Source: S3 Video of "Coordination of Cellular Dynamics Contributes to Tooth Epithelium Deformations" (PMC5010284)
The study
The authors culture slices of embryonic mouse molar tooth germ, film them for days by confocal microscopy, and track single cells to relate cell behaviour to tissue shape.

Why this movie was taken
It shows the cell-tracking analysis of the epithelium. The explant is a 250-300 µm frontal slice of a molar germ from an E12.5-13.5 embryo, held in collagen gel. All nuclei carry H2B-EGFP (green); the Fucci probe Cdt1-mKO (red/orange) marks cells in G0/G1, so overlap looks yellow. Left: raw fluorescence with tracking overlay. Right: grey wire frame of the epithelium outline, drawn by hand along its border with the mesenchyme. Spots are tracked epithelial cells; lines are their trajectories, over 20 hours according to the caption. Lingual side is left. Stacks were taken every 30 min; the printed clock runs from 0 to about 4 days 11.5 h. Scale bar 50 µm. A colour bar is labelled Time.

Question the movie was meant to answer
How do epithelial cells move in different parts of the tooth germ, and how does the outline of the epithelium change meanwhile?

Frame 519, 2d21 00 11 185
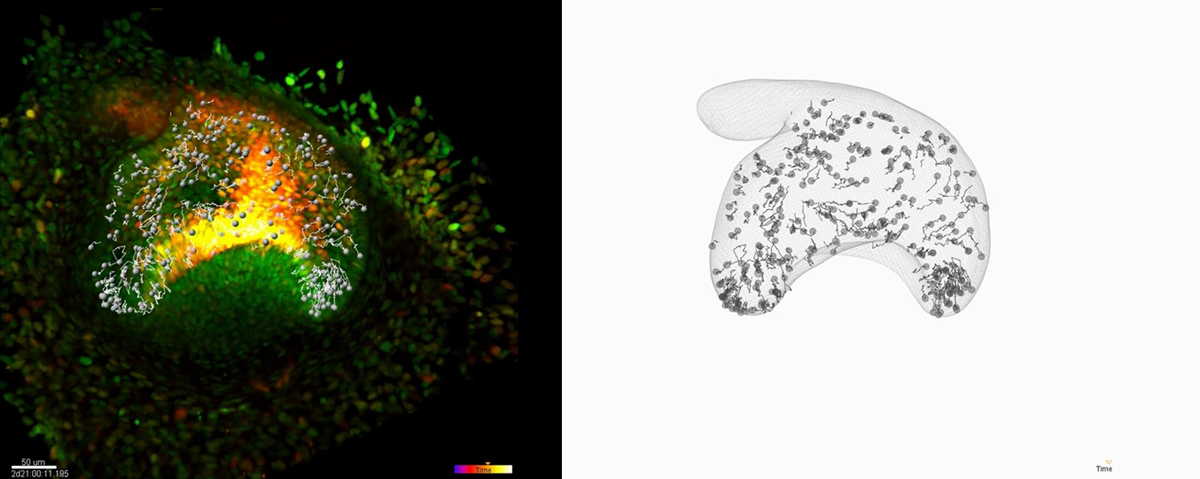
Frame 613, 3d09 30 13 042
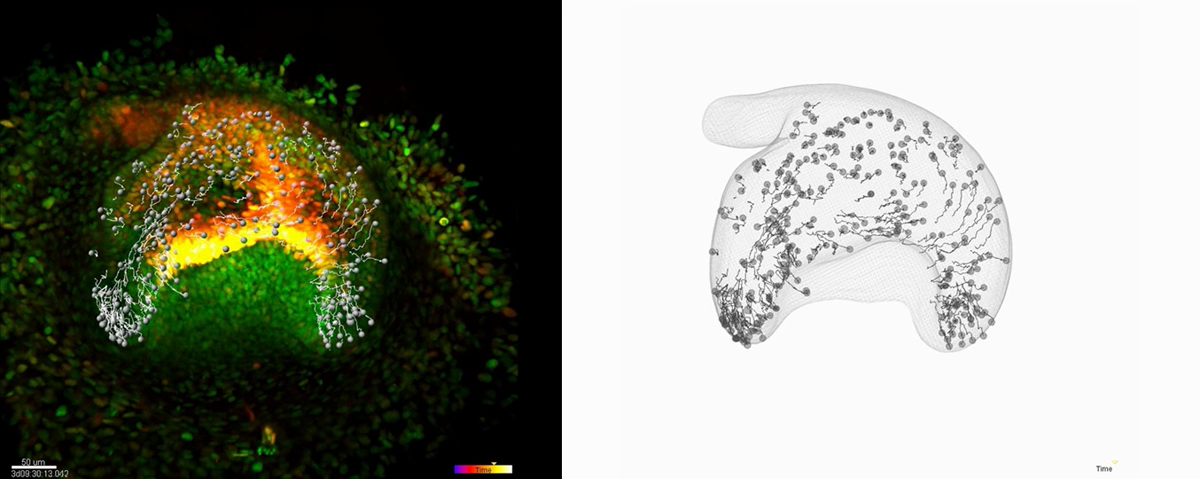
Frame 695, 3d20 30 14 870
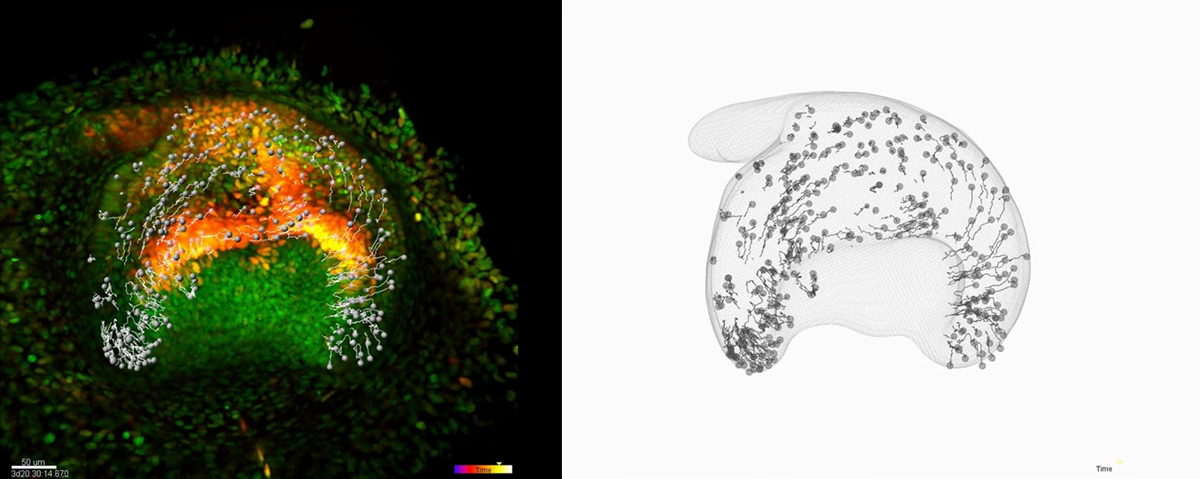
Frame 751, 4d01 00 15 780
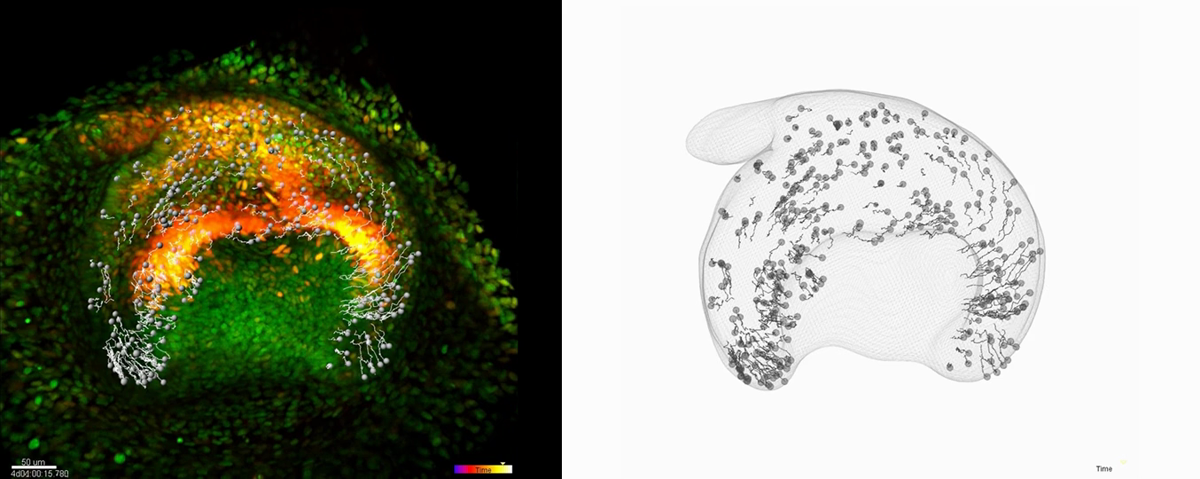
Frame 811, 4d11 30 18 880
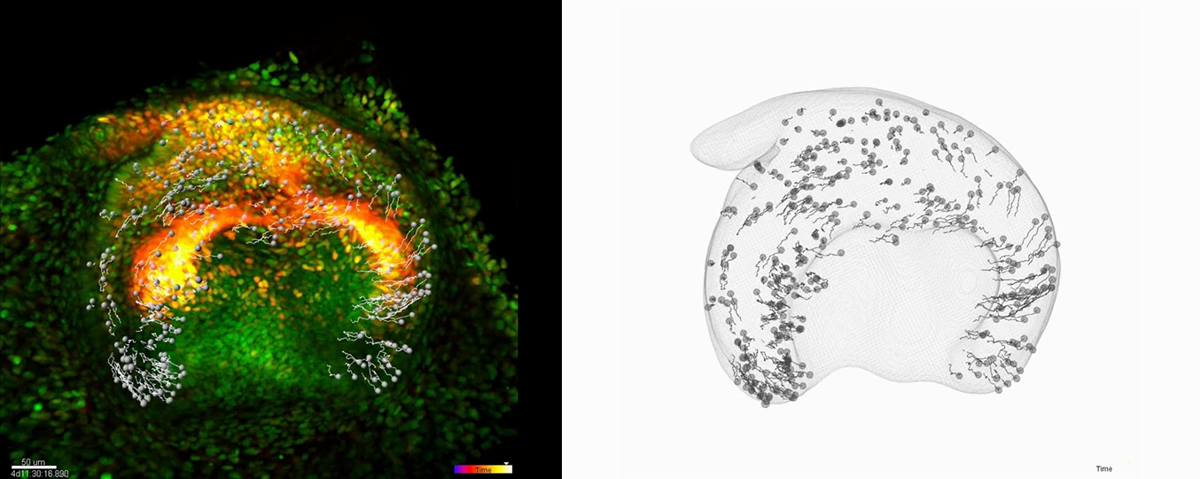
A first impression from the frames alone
The single G0/G1 roof resolves into two double-bright foci, one per arm, which might be early cusp (secondary knot) territories. Seen: at 3d09h the brightest H2B-EGFP plus Cdt1-mKO palisade lies across the lingual roof and continues onto the buccal side. By 3d20h-4d01h the mid-roof and lingual roof lose double brightness, the buccal focus persists, and a separate lingual focus thickens and brightens until 4d11h. Known: mouse molars form secondary enamel knots at future cusps, with buccal and lingual cusps both appearing in a frontal plane. Inference: the resting domain may be splitting into two cusp-related centres, the buccal one continuous with the older domain and the lingual one later. The plain alternative is a wave of G1 lengthening moving down both arms while the middle tilts out of focus. The roof shows no cusp fold yet, so this is a lead only.

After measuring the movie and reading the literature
Two bright zones where tooth cusps will form
In one cultured mouse molar slice the bright resting zone under the crown comes to look like two zones, one on the cheek side and one on the tongue side, before two cusp-like bays appear; the authors already describe this as secondary enamel knots, and much of the dimming between the zones may be optical.

A mouse molar starts its crown with one non-dividing centre, the primary enamel knot, and later gains secondary knots at future cusps. The lead asked whether the end of S3 shows that step. Two limits come first. No marker or z-stack exists to identify knots, and everything live comes from one explant: S2 appears to be the same slice as S3, and the other three movies cannot test the point.

Two foci are seen. In S3 the mid-roof green falls from 242 at frame 613 to 95 at frame 751. The buccal peak stays at 230-250 in 11 of 11 frames, and the lingual peak dips to 172 at frame 719 and returns to 252 at frame 813. The order given by the first reader is right, though the dimming begins earlier, at about frames 649-673.

The word 'split' is too strong. In all 9 enlarged S2 frames the red G0/G1 arch stays connected. Mid-roof red does dim, from a mean of 242 to 223 with clipping falling from 0.38 to 0.09, but green falls much more.

A depth check went partly against the lead. In S2 the papilla just beneath the mid-roof darkens along with it: mid/arms papilla green falls from 1.12 to 0.67 between 84 and 92 h, as roof green falls from 1.06 to 0.65. Tilt or scatter could therefore explain most of the mid-roof loss until 108 h. It does not explain the lingual brightening, which rises from 1.6 to 3.1 relative to the tissue beneath.

Cusps do seem to follow. S2 runs 17 h longer than S3, and by 116-124 h shows two papillary bays and a ridge between them. But the bright patches end on the outer flanks, and the buccal one keeps moving outward as the band widens, which also fits a spreading front of cell-cycle exit. Cusp territories are supported by shape. That the patches are the knots is untested.

The source paper states the event directly: the primary knot moves buccally and a new one appears lingually. Figs 1E and 4G label two secondary knots on one connected arch, and fixed E16.5 germs look alike. PMC8126415 cites fate mapping with the same buccal-lingual asymmetry.

Verdict: observation partly confirmed, interpretation partly supported, and already the authors' own result. What remains is a timing detail in one slice and a caution about optical dimming.

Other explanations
1. Depth, tilt or scatter dims the mid-roof: about 70% as a main part of the dimming, about 20% as the whole two-focus pattern. For: papilla green beneath falls together with the roof (mid/arms 1.12 to 0.67 between 84 and 92 h), green falls more than red, as scatter would give. Against: lingual roof brightens 1.6 to 3.1 relative to its papilla; mid ratio falls further at 112-116 h; two bays are real shape. A z-stack would decide.
2. A spreading front of G1 lengthening or differentiation down both arms: about 40% as a contributor, about 15% as the whole. For: band widens 163 to 275 px, buccal focus moves outward, patches sit on flanks. Against: the lingual peak dips to 172 and returns to 252, and bays form. Not exclusive of cusp formation.
3. Saturation and mKO bleed into green: likely shapes contrast, about 5% as the whole. Green rises with red (70 at red about 100, 130 at red about 225), but up to half or more of the roof red is clipped, so this is not a clean test.
4. Track overlay: excluded, as S2 has none.

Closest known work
PMC5010284 (source, opened): same event, same sides, same order, same name; lacks a timed intensity profile and any depth check.
PMC8126415 (opened, passages): cites Du et al. 2017 that the primary knot contributes clonally to the buccal secondary knot and may not to the lingual; same asymmetry, from fate mapping. Du et al. itself was not found or opened.
PMC12079774 (opened, passages): cusps placed at secondary knots; sulcus sharpening without proliferation; mechanics, not this split.
PMC6715786 (opened, passages): knots form at cusps; Spry4 mutants.
PMC4425875, PMC2912281, PMC6761786: search openings only.
Left as new after these: only the intensity timing in one explant and the warning that the mid-roof dimming is partly optical.

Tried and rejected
First S3 polar profile: mask jumped between frames. First S3 column profile: lost the lingual arm after frame 680; its mid-roof red fall (238 to 197) is kept as evidence against my earlier claim of unchanged red. Column-maximum red: biased upward, replaced by mean and clipped fraction. S2 contour at 80-95 h: mixed with search-window edges, not used. S2 buccal peak at 124 h: failed fit. S2 red minimum fell to 163 at 116 h, also against unchanged red. 'The G0/G1 domain does not dim at all' is withdrawn.

